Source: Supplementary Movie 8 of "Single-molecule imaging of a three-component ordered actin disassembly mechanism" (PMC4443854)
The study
The authors use purified proteins and multi-wavelength TIRF microscopy, with no cells, to examine how mammalian Coronin-1B (Cor1B), Cofilin-1 (Cof1) and AIP1 act on single actin filaments.

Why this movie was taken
To follow AIP1 on actively growing filaments, where the original growing barbed end can be identified. Green is Oregon-green actin (rabbit muscle), red is Cy3-Cof1 (human), blue is AIP1-SNAP647 (mouse). Cor1B (mouse), profilin and an excess of actin monomers are present but not separately labelled. The related figure also uses the formin Daam1 at barbed ends; this movie's caption does not list it. In that figure filaments are not tethered to the glass, and dextran limits their diffusion. Only part of each labelled protein carries dye. Single small panel; the white arrow marks the original barbed end, and the yellow arrow is the authors' mark for a site of interest. The printed clock runs from 00:00 to 05:57 (read as min:s), 120 frames, so about 3 s apart. No scale bar is visible.

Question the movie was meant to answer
Where and when do AIP1 and Cof1 signals appear on a growing filament, how long do they stay, and what happens to the filament?

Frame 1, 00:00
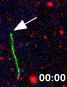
The system is a minimal actin-turnover machine built from purified proteins around one filament. ATP-actin, largely as profilin-actin, joins at the barbed end. Subunits then hydrolyse ATP and release phosphate, so the filament is chemically oldest toward its pointed end. In other work, Cof1 binds cooperatively to ADP-actin and changes the filament's twist, coronin recruits Cof1 to filament sides, and AIP1 joins Cof1 there and induces severing (PMC10638096). Because growth identifies the original barbed end, the experiment can test whether AIP1 arrives on old or new actin, whether Cof1 precedes it, and whether the filament breaks where they meet.

At this moment the filament is continuous, and actin dominates the signal from the marked barbed end along almost its whole length. No AIP1 spot stands out: the slight AIP1-channel signal near the old end is no stronger than that seen along other bright actin. Only the faint pointed tip carries weak Cof1 signal, with a Cof1 spot alongside, so a little Cof1 may already be on the oldest actin. The bright Cof1 spots away from the filament are probably clusters or protein stuck to the glass. One frame cannot show growth, binding order or severing.

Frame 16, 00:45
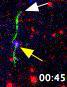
AIP1 and Cof1 gather at one site on the older half of the growing filament, and the filament has probably been cut there within seconds. Both are absent from this site at 00:24, appear together at 00:27 and persist to 00:45, so any lead by Cof1 is too brief or too weakly labelled to see here. The site lies about two-fifths of the way up from the pointed end, within actin apparently present at the start and thus at least 27 s old. That fits ADP-rich actin, though nucleotide state is not measured. Cof1 alone shades the pointed tip intermittently from 00:09 to 00:21, and AIP1 touches mid-filament for a frame at 00:06; neither lasts.

Actin is continuous through the site at 00:30, drops almost to background by 00:33, and by 00:36 the two sides are stepped sideways from each other. Cof1 and AIP1 therefore probably break the lattice 6-9 s after arriving. The pieces stay close, perhaps because dextran slows their diffusion, so full separation is not yet shown. Allowing for the break, total length has grown by very roughly a fifth, so actin is still being added at the barbed end.

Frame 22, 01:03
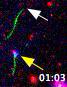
The severed pieces now come apart at the site holding AIP1 and Cof1, which confirms that the loss of actin signal and sideways step there marked a real break. The two sides remain offset but close until 00:54, a clear gap opens at 00:57, and by 01:03 the fragments have drifted well apart. Separation thus becomes obvious about 30 s after both proteins appeared, although the cut itself probably came more than 20 s before the pieces moved away.

AIP1 and Cof1 stay on the older fragment. Because filament polarity is fixed, the end they occupy is its newly made barbed end, while the other fragment's new pointed end looks bare. The fragment bearing the original barbed end lengthens slightly, consistent with continued growth. The older fragment shows no clear elongation despite excess monomer, so AIP1 and Cof1 may be blocking addition there. However, bending and drift limit the length comparison over so short a time.

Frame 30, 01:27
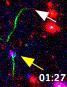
The severed fragments now behave differently, which supports the idea that AIP1 and Cof1 block growth at the new barbed end. The fragment with the original barbed end grows by roughly a quarter between 01:03 and 01:24, so polymerisable actin is still available. By 01:27 its newest part is faint, probably because the untethered tip has moved out of the thin TIRF layer. The older fragment swings and straightens but keeps the same length within a few percent, although its exposed end should also accept profilin-actin.

AIP1 and Cof1 remain at that end throughout, about 60 s after they first appeared and 30 s after the gap became clear. They therefore outlast severing, probably as a cap, as reported for these proteins in other work (PMC10638096). Direct capping is not proven: unlabelled Cor1B could contribute, or the end could be structurally damaged. The older fragment does not clearly shorten either, so there is no sign yet of rapid disassembly from its pointed end.

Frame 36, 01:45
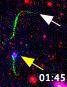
AIP1 and Cof1 still hold the older fragment's new barbed end, now 78 s after they appeared and 48 s after the gap became clear, and that fragment still shows no net elongation. This strengthens the case for a long-lived cap, although damage at the end or unlabelled Cor1B remains possible. Cof1 signal looks weaker relative to AIP1 from about 01:36. Cof1 may be leaving while AIP1 stays, but bleaching of a few Cy3 dyes would look similar. The fragment appears slightly shorter, but no more than its swinging and faint pointed tip could explain, so depolymerisation is not established.

The fragment with the original barbed end grows little measurably until 01:42. Its dim tip then appears farther out at 01:45, which probably reflects some growth plus movement in and out of the TIRF layer. Its older part carries no lasting AIP1 or Cof1 spot, so age alone does not guarantee loading; a rare, local Cof1 nucleation event is probably needed.

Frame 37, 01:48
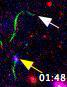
The older fragment moves as a unit and carries AIP1 and Cof1 with it, which shows that both are bound to its new barbed end rather than stuck to the glass beside it. The mixed AIP1-Cof1 spot and the far pointed end shift by a similar distance in the same direction, and the length between them hardly changes. The end therefore still neither grows nor visibly shortens, 81 s after the proteins appeared. Cof1 is still detectable alongside AIP1, so its earlier dimming has not become a clear loss.

The fragment with the original barbed end changes shape without clear elongation. Its dim tip now appears slightly closer in, so the extension I partly credited to growth at 01:45 may have been mostly motion. The faint break in actin signal behind that tip is probably filament lying above the TIRF layer; without a local AIP1-Cof1 spot or separating pieces, it is not evidence of a second severing event.

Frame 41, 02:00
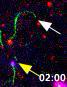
The two barbed ends continue to diverge: the original one keeps growing slowly, while the one made by severing stays occupied and static. The fragment with the original barbed end lengthens by very roughly a tenth as its tip curls round. Its actin is continuous again by 01:51, supporting a dip out of the TIRF layer rather than a second cut.

AIP1 and Cof1 remain at the older fragment's new barbed end, 93 s after they appeared, and move with it as it shifts, without clear net growth or shortening. Cof1 is plainly present at 02:00, so I now doubt the loss suggested at 01:45. The partial separation of their signals at 01:57 probably reflects filament motion between colour exposures.

At 02:00 a bright Cof1 spot appears at the growing fragment's new pointed end, with little or no AIP1 signal. That end contains older actin, so binding is plausible, but a passing Cof1 cluster would look the same in one frame.

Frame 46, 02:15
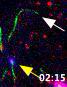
AIP1 still occupies the older fragment's new barbed end, 108 s after it appeared and 78 s after the gap became clear, and that end shows no sustained growth. AIP1 stays visible throughout, while Cof1 is weak at 02:06, plain at 02:09 and 02:12, and weak again at 02:15. Its return argues against one-way loss. Either few labelled Cof1 molecules are moving through the TIRF layer, or Cof1 exchanges while AIP1 stays; the movie cannot separate these. The fragment looks slightly shorter at 02:15, but its pointed tip is dim, so depolymerisation remains unproven.

The fragment with the original barbed end extends by at most about a tenth, partly because its tip uncurls outward, so net addition there is slow and hard to separate from bending. The Cof1 spot at its pointed end is gone by 02:03, leaving bare actin; it was probably a passing cluster or very brief contact. That contrasts with the lasting AIP1-Cof1 complex at the severed barbed end.

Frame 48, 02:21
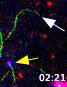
Cof1 is again clearly present with AIP1 at the older fragment's new barbed end, so its weakness at 02:15 was another fluctuation, not departure. The pair swings with the fragment's tip and remains at its very end 114 s after appearing, while the fragment shows no clear net growth or shortening. A stable AIP1-containing cap remains the best explanation. The fluctuations still cannot show whether Cof1 molecules exchange beneath AIP1 or a few dyes move through the TIRF layer.

The fragment with the original barbed end gains at most a few percent in length, too little to separate from bending. Its curved, newer part is brighter and continuous again, so the filament there had probably dipped away from the glass. Its older actin now bends near the pointed end, which has swung close to a neighbouring filament, and a small spot of mixed actin and Cof1 signal sits beside the bend. Cof1 may be loading onto aged subunits there, but a passing cluster is equally possible; no clear AIP1 accumulation or break accompanies it.

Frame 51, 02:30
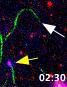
The original barbed end is adding actin again. Its fragment is very roughly 5-10% longer than at 02:21, with most of the advance appearing at 02:30 as the tip curves further round. A faint stretch near the bend at 02:27 is continuous by 02:30, so it was probably filament leaving the TIRF layer, not a cut.

On this fragment's older actin, the Cof1 spot near the bend persists from 02:21 through 02:30. That makes a passing cluster less likely and fits Cof1 loading onto aged subunits, though protein stuck to the glass beneath remains possible. No clear AIP1 accumulation has followed, and the filament is unbroken there.

AIP1 remains at the severed barbed end 123 s after appearing, with Cof1 weak at 02:24 but strong at 02:30. The older fragment looks slightly longer, but mostly toward its dim pointed tip. It has probably settled into the TIRF layer; this weakens the suggested shortening at 02:15 but does not establish growth.

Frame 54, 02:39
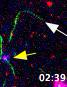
Cof1 is probably bound to the older actin of the fragment with the original barbed end. Its spot follows the filament as the bend straightens between 02:30 and 02:39, keeping roughly the same distance from the pointed end, so protein stuck to the glass is now unlikely. A larger Cof1 cluster beside it at 02:33 has moved off by 02:36 and is separate. The bound spot has lasted about 18 s without clear AIP1 accumulation or a break, so a small amount of Cof1 alone has not been enough to sever here.

This fragment gains at most about 5% at its dim barbed end. A gap with nearby Cof1 signal at 02:36 is faintly bridged by actin at 02:39, so it was not a cut.

AIP1 and Cof1 still occupy the severed barbed end 132 s after appearing, moving with the older fragment as it shifts. That fragment shows no net growth, and its slightly shorter appearance is within the variation from bending and dim ends, so the cap interpretation stands.

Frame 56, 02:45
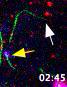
The original barbed end is still open to actin, while the severed one remains held by AIP1. The fragment with the original end is roughly 5% longer than at 02:39, a small gain partly confounded by its tip swinging outward. It is now about twice as long as the corresponding piece was at 00:45, while the older fragment has gained nothing. Its actin is continuous around the bend at 02:42 and 02:45, confirming that the earlier faint stretch was not a cut. A large Cof1 cluster beside the growing tip at 02:42 is not retained there at 02:45, so it was probably passing rather than loading onto this young actin.

On the older actin, the smaller Cof1 spot is weaker but still detectable about 24 s after it appeared. Its paler mix could include a little AIP1, but this is near background, and the filament stays intact.

AIP1 moves with the older fragment's severed end 138 s after arriving. Cof1 is strong at 02:42 and weaker at 02:45, within its earlier fluctuations. The fragment bends without clear length change, consistent with continued capping and no rapid pointed-end loss.

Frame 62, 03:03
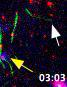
The growing fragment may be breaking at its bend, while its original barbed end keeps adding actin. Its tip advances so that its overall span is very roughly 10-15% longer than at 02:45, despite some swinging. Actin at the bend is continuous at 02:48, fades from 02:51, and at 03:03 shows a clear gap with offset sides and a Cof1 spot at the end of the older part. Bending strain plus Cof1 could cause a cut, but earlier gaps here closed again, and this one has no clear AIP1 and no drifting apart yet, so severing is only a possibility.

Nearer the pointed end, the other Cof1 spot remains on intact actin 42 s after it appeared, which weakens bleaching as the reason it dimmed at 02:45.

AIP1 stays at the first severed end 156 s after arriving, with Cof1 still beside it. Their partial separation at 03:00-03:03 probably reflects motion between exposures. This fragment now lies against a neighbouring filament, making its length harder to judge, but it shows no clear sustained growth.

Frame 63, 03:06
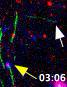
The growing fragment more probably has been cut at its bend, although the break is still not proven. Its newer part, kinked at 03:03, now lies almost straight at roughly the same total length, and its original barbed end has swung farther out. That advance therefore needs little new actin. Straightening without the older part moving is what a freed piece would do, but the two sides have not drifted far apart, and a loop of filament above the TIRF layer could still join them. Cof1 at the older part's end is now weak and AIP1 is not evident, so this would differ from the first severing. Meanwhile, the Cof1 spot nearer the pointed end persists on intact actin after 45 s.

AIP1 and Cof1 overlap again at the first severed end, 159 s after arriving, and travel with that fragment as it swings clear of its neighbour. This supports motion as the cause of their apparent separation. Its pointed end reaches the panel edge, so growth cannot be judged.

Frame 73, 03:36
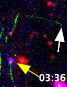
The older actin of the growing fragment now looks strained at its bound Cof1 spot. The spot persists to 03:36, about 75 s after it appeared, but only then does actin fade beside it and the short pointed-end piece lie bent away. This resembles the state around the first severing, although without clear AIP1, and one frame cannot separate a cut from a kink dipping out of the TIRF layer.

A cut at the upper bend remains the more probable reading. Earlier dim spells there closed within a few frames, but no actin bridges the two sides in any frame since 03:03, and at 03:09 the older side's upper tip hooks away from the newer part, as a free end could. Two facts keep this open: the pieces stay close for 30 s, and the older side's upper end, which would be a new barbed end, does not elongate although no AIP1 is visible on it. Unlabelled proteins could block it, or a loop above the TIRF layer could still join the pieces. Beyond it, the original barbed end advances mostly after 03:27, by very roughly 10%, consistent with continued actin addition.

AIP1, with Cof1, still rides the first severed end 189 s after arriving, and that fragment shows no sustained growth. The large Cof1 cluster beside it at 03:36 is separate from the filament.

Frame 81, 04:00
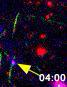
The older actin of the growing fragment has probably been cut at its long-lived Cof1 spot, so the strain seen at 03:36 was likely the start of failure. The short pointed-end piece lies off to one side at 03:39 and no longer continues the filament by 03:42, when the remaining segment ends where the Cof1 spot had been; Cof1 there weakens by 03:45 but leaves a faint trace. AIP1 shows there brightly but only at 03:48, after the break. That could be a short contact with the new end, but a similar AIP1 spot off the filament in the same frame makes a passing molecule or cluster equally plausible. Faint actin below this end at 04:00 keeps the cut unproven.

AIP1 stays at the first severed barbed end 213 s after arriving, with Cof1 weak at 03:45 and strong again by 03:48. A speck of actin just beyond it at 03:57 and 04:00 could be renewed addition, but a neighbouring filament lies close by, so capping still fits best. The original barbed end fades toward the panel edge, making its growth unmeasurable.

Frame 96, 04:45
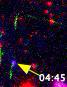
AIP1 joins a site in the middle of the short older segment that Cof1 had already occupied. Cof1 signal there rises clearly by about 04:15 and stays raised, while AIP1 is absent until it appears brightly at 04:39, fading by 04:45. Cof1 therefore leads AIP1 by roughly 24 s here, an order the first site was too fast to show, and it matches the order found in other work (PMC10638096). Actin remains continuous through the site.

AIP1 still holds the first severed barbed end 258 s after it arrived; the actin speck beyond it never lengthens, so the cap has not given way. Cof1 there is weak relative to AIP1 from about 04:33 to 04:42, which may be departure, bleaching or another fluctuation. A large Cof1 cluster overlaps this fragment at 04:15 but is not retained. Its dim pointed tip retreats by about a fifth of its length around 04:33 and does not return.

The faint actin below the second probable cut is gone by 04:06, supporting that cut. Weak Cof1 lingers at that new pointed end until the segment loses about another fifth there between 04:33 and 04:42. Both losses look like pointed-end shortening, though a tip lifting out of the TIRF layer is possible. The gap at the upper bend stays dark, so a cut there remains probable, and the newer part now reaches the panel edge.

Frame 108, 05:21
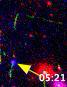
AIP1 returns to the Cof1-occupied site within the short older segment, but the filament survives. AIP1 is bright there again at 04:51 and 04:57, fades by 05:03, and flickers back weakly at 05:12-05:15. Cof1 stays at the site for most of this time, so AIP1 is the partner that comes and goes here, the reverse of the first severed end. Actin is continuous through the site at 05:21, so repeated brief contact by AIP1 with Cof1 has not cut it, perhaps because too little is bound or AIP1 leaves too soon. The segment holds its length but does not regain the pointed-end piece lost before 04:45, which suggests that the loss was real.

AIP1 remains at the first severed barbed end 294 s after arriving. Cof1 is visible there again at 04:57 and 05:15, so its earlier dimming was not final departure or complete bleaching. That fragment holds its shortened length without growing. An actin speck reappears beyond the end but does not lengthen, so it is probably part of a neighbour, and capping still fits best. The newer part still reaches the panel edge, leaving its growth unmeasurable.

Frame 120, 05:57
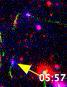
AIP1 and Cof1 appear together at a third site late in the movie, at the upper bend where the newer part of the growing fragment begins. Both are absent there at 05:39, bright together at 05:45, and still present at 05:57, when AIP1 dominates. An AIP1 spot without Cof1 lies just off the filament at 05:42, and a mixed AIP1-Cof1 particle has sat off the filament since 05:36. Arrival of a ready-made complex or cluster is therefore as plausible as stepwise loading. This actin was laid down minutes earlier, so it is probably ADP-rich, as at the first cut. The new spot lies on the newer part's side of the gap that has stayed dark since 03:03; actin beyond it is as dim and patchy as before, so no new cut is established before the movie ends.

Cof1 remains in the middle of the short older segment, strongest from 05:27, mostly without clear AIP1. It has now been there about 100 s, and the segment remains intact, so Cof1 again persists without visible severing.

AIP1 still occupies the first severed barbed end 330 s after arriving, with Cof1 detectable and no sustained elongation. A long-lived cap remains the best explanation, though unlabelled Cor1B may contribute.

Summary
Actin filaments grow by adding ATP-actin at the barbed end, and their older subunits become ADP-rich, the state Cof1 prefers in other work. Here AIP1 and Cof1 appeared together at 00:27 on the older half of a growing filament. Actin signal there was lost by 00:33, the two sides were offset by 00:36, and a clear gap opened by 00:57. AIP1 stayed on the older fragment's new barbed end to the end of the movie, with fluctuating Cof1. That end showed no growth, while the fragment with the original barbed end doubled in length between 00:45 and 02:45 and kept elongating until it could no longer be measured (about 04:00). AIP1 and Cof1 therefore probably cut the filament and then cap the new barbed end, leaving a fragment that cannot regrow. The growing fragment was probably cut again at its upper bend at 03:03, and near its pointed end around 03:36-03:42, at a Cof1 spot without clear AIP1. AIP1 later joined Cof1 at a third place (04:39) without a visible cut, and an AIP1-Cof1 spot at 05:45 had an unresolved outcome.

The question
The movie answers this in large part. Both signals appear at 00:27 within older actin, away from the growing barbed end. Neither clearly leads there, so any shorter delay is hidden by the 3 s interval and partial labelling; at the site joined by AIP1 at 04:39, Cof1 is there about 24 s earlier. Actin loss at 00:33, offset sides at 00:36 and the gap at 00:57 show severing, probably 6-9 s after arrival. AIP1 then stays at the new barbed end to the last frame, at least 330 s after arriving; Cof1 is present with fluctuations. Lack of elongation beside a growing original end supports capping, as reported in other work (PMC10638096). The study's two-colour movie agrees: ends cut by Cof1 alone regrow, while those made with Cor1B and AIP1 present show little growth. This movie alone does not prove it, because it follows one filament and unlabelled Cor1B cannot be seen.

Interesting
1. Cof1 at the severed end fluctuates and falls by roughly a third after 04:00, while AIP1 barely changes. Cof1 may exchange or leave while AIP1 stays, but few dyes, bleaching, TIRF depth and near-saturated AIP1 signal could explain it. My confidence is low to moderate. Single-molecule imaging with Cof1 in two colours, exchanged by flow, would test this.

2. Binding does not always cut quickly. The first site broke within about 9 s, Cof1 sat on older actin from 02:21 to 03:36 before a probable break, and the site AIP1 joined at 04:39 left the actin continuous. Severing may need enough bound protein, lasting AIP1 or bending strain. My confidence is moderate for the difference and low for the cause. Counting molecules on many filaments at controlled tension would test it.

3. The capped older fragment keeps its length for about four minutes, then loses about a fifth from its pointed end around 04:33, as the other old segment also does by 04:42. These may be pointed-end losses, slow beside severing, so cutting and capping alone may not clear actin quickly. My confidence is low, because the tips are dim. Tracking fiducial-marked fragments, with and without free monomer, would test it.

